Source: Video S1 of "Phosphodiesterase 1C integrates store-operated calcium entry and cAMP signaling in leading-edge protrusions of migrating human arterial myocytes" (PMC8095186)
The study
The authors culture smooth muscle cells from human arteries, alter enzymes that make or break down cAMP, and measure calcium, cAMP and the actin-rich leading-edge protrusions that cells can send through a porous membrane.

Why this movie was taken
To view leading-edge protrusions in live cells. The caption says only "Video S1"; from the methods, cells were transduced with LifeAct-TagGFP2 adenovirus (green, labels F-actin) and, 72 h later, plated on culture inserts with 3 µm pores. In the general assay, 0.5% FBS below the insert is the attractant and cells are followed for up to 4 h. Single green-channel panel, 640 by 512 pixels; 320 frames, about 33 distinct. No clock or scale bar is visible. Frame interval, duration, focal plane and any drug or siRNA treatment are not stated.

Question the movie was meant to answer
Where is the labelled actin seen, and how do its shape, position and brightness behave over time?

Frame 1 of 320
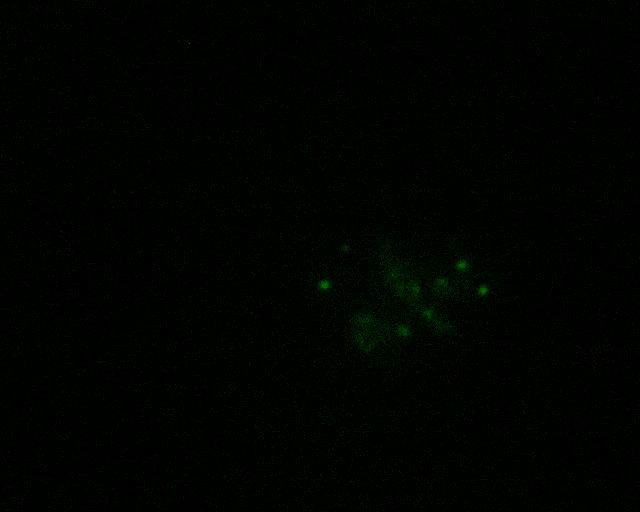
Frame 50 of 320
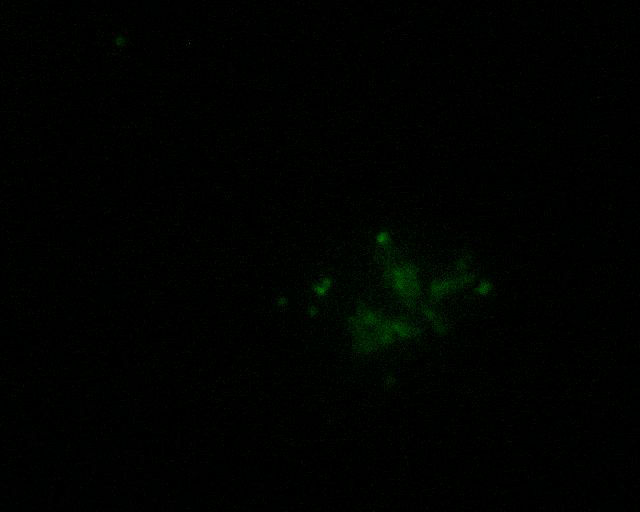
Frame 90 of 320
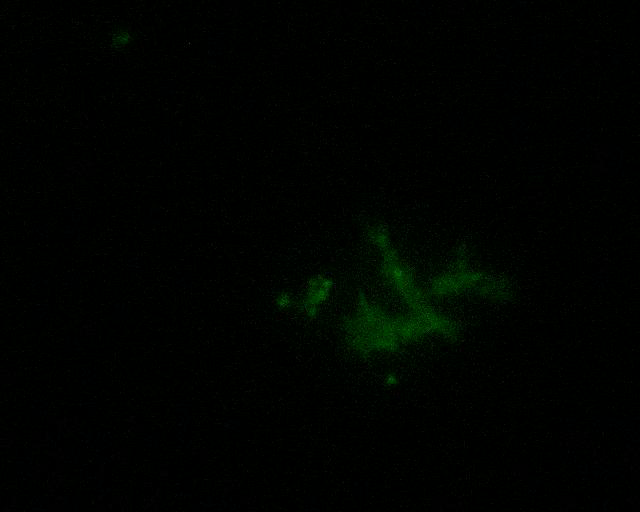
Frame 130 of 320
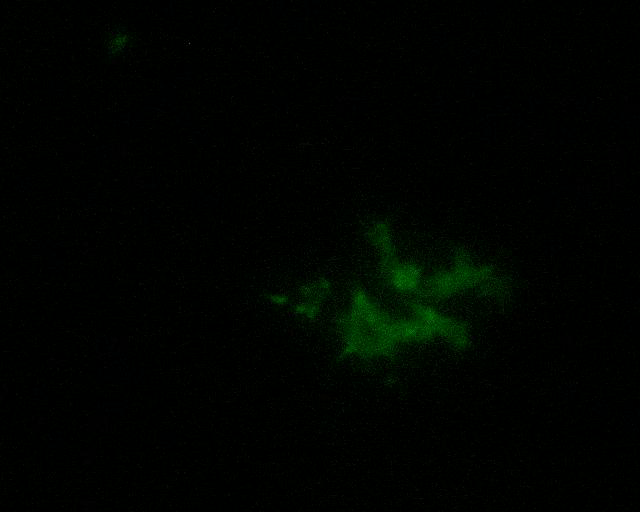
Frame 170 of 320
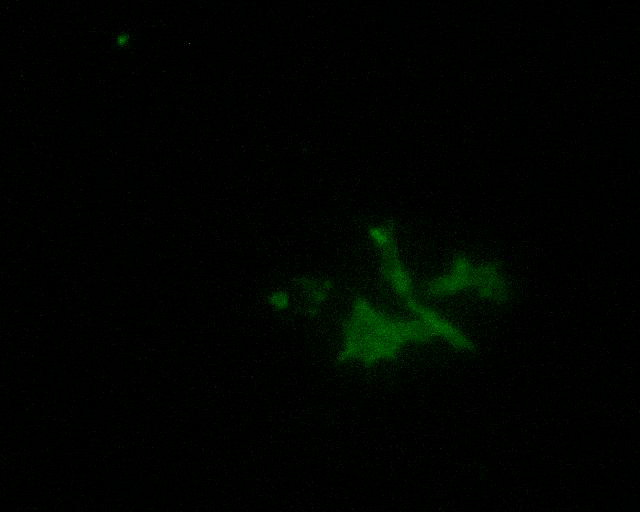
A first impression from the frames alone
The actin network breaks up close to its starting layout, as if each emergence site keeps its own territory. Seen: at frames 1-10 the lower patch, a compact focus beside it and a junction focus are separate sites. They merge by about frames 80-130. When the sheet divides at frames 220-250, the triangular piece lies over the original lower patch, the rounded inner end of the arm lies close to the original neighbouring focus, and the inner end of the straight bar lies near the original junction focus. The break therefore runs between early sites rather than through them. Known: protrusions crossing a porous membrane are tethered where they pass through. Inference: fusion below the membrane may be only overlap or weak joining, so contraction gathers actin back to each pore or adhesion and the sheet splits midway. The notes describe the split and some reused sites, but not this return of the whole layout.

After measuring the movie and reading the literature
Some actin spots persist; old borders do not
In one movie of one cluster, 5 of the 8 bright actin spots tracked from the first frame still lie in bright actin when the merged sheet breaks up, but the sheet does not divide along its starting borders.

Two tests the idea needs cannot be run: no pore image exists, and this is the only movie. Everything below is one cluster.

The first reader proposed that the merged actin sheet breaks back into its starting layout, as if each emergence site kept a territory. The positions are partly right; the territories are not supported.

Positions. The field is steady to frame 250. Of eight foci tracked from frame 1, five are in bright actin at frame 250; of fifteen tracked from frames 1-60, seven are. Early foci lie 3.4-5.2 px from a final peak, against about 9 px for random points, and displacing the early map lowers its match with frame 250 (0.75 to at most 0.49). Three results limit this. Peaks from the merged frames match the final ones about as well as early peaks, and only 8 of 27 final peaks have a focus from frames 1-20 within 5 px. The key spot beside the patch is detected within 5 px of its start in 16 of 26 images, just at the chance limit. One flank focus is undetected at frames 120-160 and then seen again. So persistence is real for some sites, strongest at the junction (24 of 26), but continuous anchoring of all is not shown.

Partition. In 7 of 7 images to frame 60 the small spot is linked more to the patch than to the junction, marginally at first, and the junction more to the strand than to the small spot. At frame 250 the order is reversed: patch-spot 38, spot-junction 98, junction-strand 25; spot and junction remain one piece to the end. A return to starting territories should have parted these two early sites. The order first flips by frame 70 and then fluctuates. In absolute brightness the two links called broken are no dimmer than at the start; they are dim only beside brighter peaks. I therefore do not claim partner exchange. The gap lies 6 px from the frame-1 minimum but crosses a focus of frames 40-60.

Best account: some bright cores persist, dim actin fills in between, and later condensation opens gaps where the sheet is dim or narrow. Seen: persistence of some sites and regrouping. Untested: pores, adhesions, contraction, cell number.

The paper cites the video only as showing dynamic structures; Figs 5, 6 and S7 are fixed. The nearest known work opened shows lamellipodia cycling over fixed adhesions on glass. Little is left as new.

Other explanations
1) Territory per site, splitting back along the start layout (first reader). For: P and N look separate again with a gap 6 px from the f1 minimum; the early map resembles the final one (r=0.75); the (461,265) focus is lost and re-detected within 1-5 px. Against: N and J, two early sites, remain one unit; the gap crosses a f40-60 focus; 3 of 8 first foci are lost. Probability 0.12.

2) Overlapping cells or protrusions seen in projection. For: four units of 908-1,230 px, and brightness bridges do not prove contact. Against: nothing decisive; no membrane or nuclear label. Probability 0.2; can coexist with the best explanation.

3) Focus, brightness or display change exaggerating the gaps. For: absolute P-N and J-S saddles are not lower at f250 than early; only the peaks are brighter; possible refocus near f260. Against: P-N falls in absolute terms from 78 at f210 to 38 at f250 while its peaks rise, before any shift. Probability 0.08 as sole cause.

4) LifeAct overexpression: possible modifier at MOI 1000; does not explain where gaps form; untested here.

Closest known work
Nearest opened: PMC4167701 (keyword passages): fibroblast lamellipodia advance and retract around filopodial adhesions that mature in place. Same: fixed places under moving actin sheets. Differs: glass or gel, adhesion label, no sheet splitting. Left as new: only that, in one cluster under a filter, the final grouping differs from the early grouping.

PMC6953054 (keyword passages): same group and assay, fixed images; 3 um pores preclude whole-cell migration.
PMC6195627 (keyword passages): neurites through track-etched pores; no actin sheets.
PMC6397297 (keyword passages): same probe, dose-dependent effects up to MOI 1000.
PMC7614879 (not opened; abstract opening): retraction fibres as memory of interphase shape.
Searches returned no live record of protrusions fusing and splitting beneath a filter; that is a limited search.

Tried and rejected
Drift as cause of coincidence: rejected to f250. Chance position match: unlikely against uniform points, but that null is lenient, since merged-frame peaks match about as well. My own earlier claim that sites never disappear: withdrawn. My earlier claim that saddle order is the same at every smoothing: corrected, f10 is a tie at sigma 2.5. 'Partner exchange' as a headline: withdrawn, because absolute P-N and J-S saddles are not lower than at the start. Fraction inside units: weak test. Pore identity: cannot be run.

